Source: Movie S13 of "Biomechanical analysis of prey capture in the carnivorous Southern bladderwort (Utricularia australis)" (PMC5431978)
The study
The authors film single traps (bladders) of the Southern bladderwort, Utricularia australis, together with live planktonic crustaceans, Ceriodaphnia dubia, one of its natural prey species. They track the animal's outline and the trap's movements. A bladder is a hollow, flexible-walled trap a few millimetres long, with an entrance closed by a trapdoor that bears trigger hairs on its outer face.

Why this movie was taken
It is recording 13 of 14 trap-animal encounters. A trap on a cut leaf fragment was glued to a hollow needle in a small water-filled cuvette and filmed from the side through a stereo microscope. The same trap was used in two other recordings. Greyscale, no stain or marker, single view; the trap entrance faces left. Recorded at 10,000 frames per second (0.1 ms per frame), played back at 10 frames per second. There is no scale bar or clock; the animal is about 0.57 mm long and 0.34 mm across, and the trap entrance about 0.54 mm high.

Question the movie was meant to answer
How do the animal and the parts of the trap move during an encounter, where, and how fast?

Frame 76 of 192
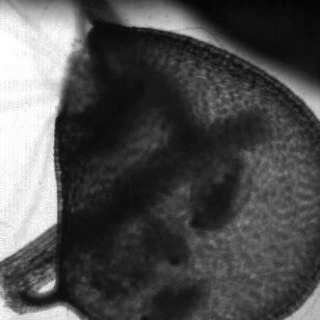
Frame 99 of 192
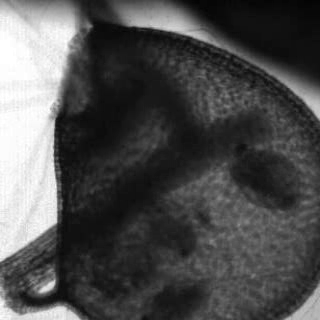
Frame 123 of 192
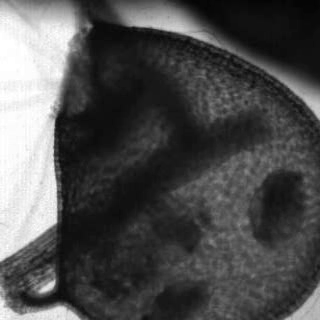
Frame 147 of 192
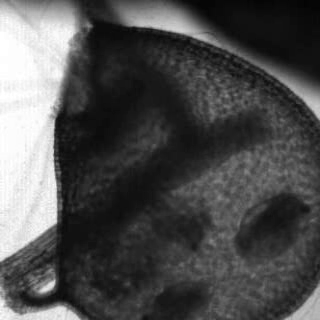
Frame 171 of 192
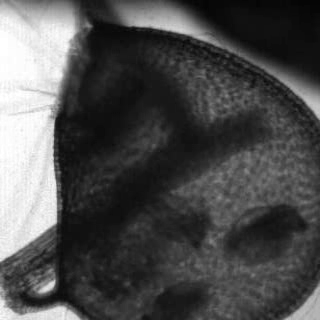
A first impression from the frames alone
The door recovers in two steps: a return while still buckled, a pause of about 6-7 ms, then a creep that ends in a sub-millisecond snap. Seen: from about frame 88 the mouth is filled again and the pale zone keeps its rounded inward bulge with the hairs folded away. Little changes until about frame 147. Folded hairs then creep outward (148-159), and between about 160 and 167 the zone narrows while the hairs fan out and swing down. Inference: regaining the door's shape is a separate event from closing the mouth. A creep followed by a snap suits a shell held near its instability, either by slow viscoelastic relaxation or by a falling pressure difference. The snap comes only after the lumen swirl has largely faded, so a pressure-timed release is possible. The hair creep would then be an early warning of the snap. The background describes neither a pause nor a delayed snap.

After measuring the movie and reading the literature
Bladderwort trapdoor closes, pauses, then pops outward
In all three filmed catches by one bladderwort trap, the trapdoor swung back while still dented inward, lingered like that for about 6-10 thousandths of a second, and then popped back to its outward bulge within about two thousandths of a second.

No recording here measures pressure, flow or the seal, so the cause is untested. What can be tested is the movement.

A bladderwort trapdoor is a curved flap. Triggered, it inverts, swings in, lets water and prey through, then closes. The first reader thought closing came in two steps: a return while still inverted, then a delayed pop.

That holds. In S13 the inner edge of the pale mouth zone swings back between about frames 62 and 80. It then creeps 0.02-0.04 px per frame until about frame 146, and over the next 2 ms moves 9-13 px, fastest at frames 163-167. A registered image-difference measure agrees. Trigger hairs swing down with it, peaking at frame 167. Compression and drift do not explain it. The pause is a slow creep, only the end of the pop is sub-millisecond, and the hairs give no early warning.

It is clear in 3 of 6 recordings, all one trap: S13, S14 (about 9 ms wait) and S6 (about 6-7 ms). S7, a largely air-filled second trap, probably shows it near frame 170, but recoils. S4 has under about 1 ms between return and unbuckling, and S2 recovers in one sweep. I claim it for one trap only.

A likely cause is a thin shell held near its unbuckling limit until the pressure load fades. But visible flow does not time the snap: prey is at rest about 4 ms before door-closed in CE14 and 7 ms before in CE07, and drifts on afterwards in CE04. That leaves room for a viscous delay in the door itself. A sticky free edge is also possible. The door ending further out than before is clear only in S13.

The source paper partly contains this. Fig. 1's legend and Methods include regaining convex curvature in re-closure, and Figs 3, S5, S11 and S12 draw it as one block. By my alignment that block ends at the snap, so the plateau sits inside the reported 10-13 ms for this trap. The authors call sequences homogeneous and mention no pause. Their re-closure times fall in two groups; a wait may explain some, but not S2.

The nearest paper opened, PMC4717191, describes unbuckling with hair unfolding during reclosure over 0.5-300 ms. What remains new is the resolved swing, wait and snap. Key 2011 high-speed and modelling papers could not be read and may show it. Real, modest, and worth tracking in the 8 unopened recordings.

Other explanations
1. Viscoelastic delayed snap-through (pseudo-bistability), about 30%. For: creep then accelerating snap, with snap several ms after visible flow stops in CE14 and CE07. Against: no relaxation time or load is known for the door; only an abstract was seen for the shell theory.
2. Free edge caught on threshold, velum or mucilage, or jammed hairs, then slipping free, about 15%. For: clear in one trap only; lower edge moves last. Against: upper door moves first and movement builds gradually.
3. Door still slightly ajar and leaking during the plateau, held inverted by inflow. Not exclusive of the others and not testable in this side view; weakened by prey at rest before the snap, but the paper shades suction until Dc.
4. Imaging artefact, under 3% for S13, S14, S6; in S7 trap recoil (frames 60-220) leaves timing uncertain.

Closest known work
Nearest opened: PMC4717191 (passages): same door type; door recloses 'by regaining its original curvature (unbuckling and concomitant unfolding of the trigger hairs) within 0.5-300 ms'; closes before walls are relaxed. Same: unbuckling, coupled hairs, variable duration. Left as new: the resolved swing, plateau and late snap in one trap.
PMC5431978 (source, opened): plots total re-closure; does not split it.
PMC5608911 (passages): closure times in other species, some not regaining the set posture on closure. No timed pause then snap.
PMC3103537 (passages): buckling model of opening; door need not return to the same position. Closing not resolved.
PMC9922547 (abstract opening only): synthetic viscoelastic shells stay inverted, then snap back after a delay.
Vincent et al. 2011 (Proc R Soc B) and Joyeux et al. 2011 are leads from memory, not available here; the source says its motion sequence and durations are similar to Vincent's, so a two-stage closure could already be shown there.

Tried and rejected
Hair creep as early warning: rejected, door border creeps at the same time or earlier. 'Little changes in the pause': corrected to slow creep. 'Sub-millisecond snap': only its last part. Snap timed by fading swirl: not supported, since prey rests about 4 ms (CE14) and 7 ms (CE07) before Dc and drifts after Dc in CE04. More-outward resting door as general sign of lost pressure: dropped, not seen in S14 row 105 or S6. Universality: rejected by S2 and S4. Rigid registration of S4 and S7 failed, so their a check curves were not used; judged from checks. In S2 the estimated shift jumps, so its curve is weak and was judged with checks. Border tracking at rows 105 and 112 of S13 locked on the rim.

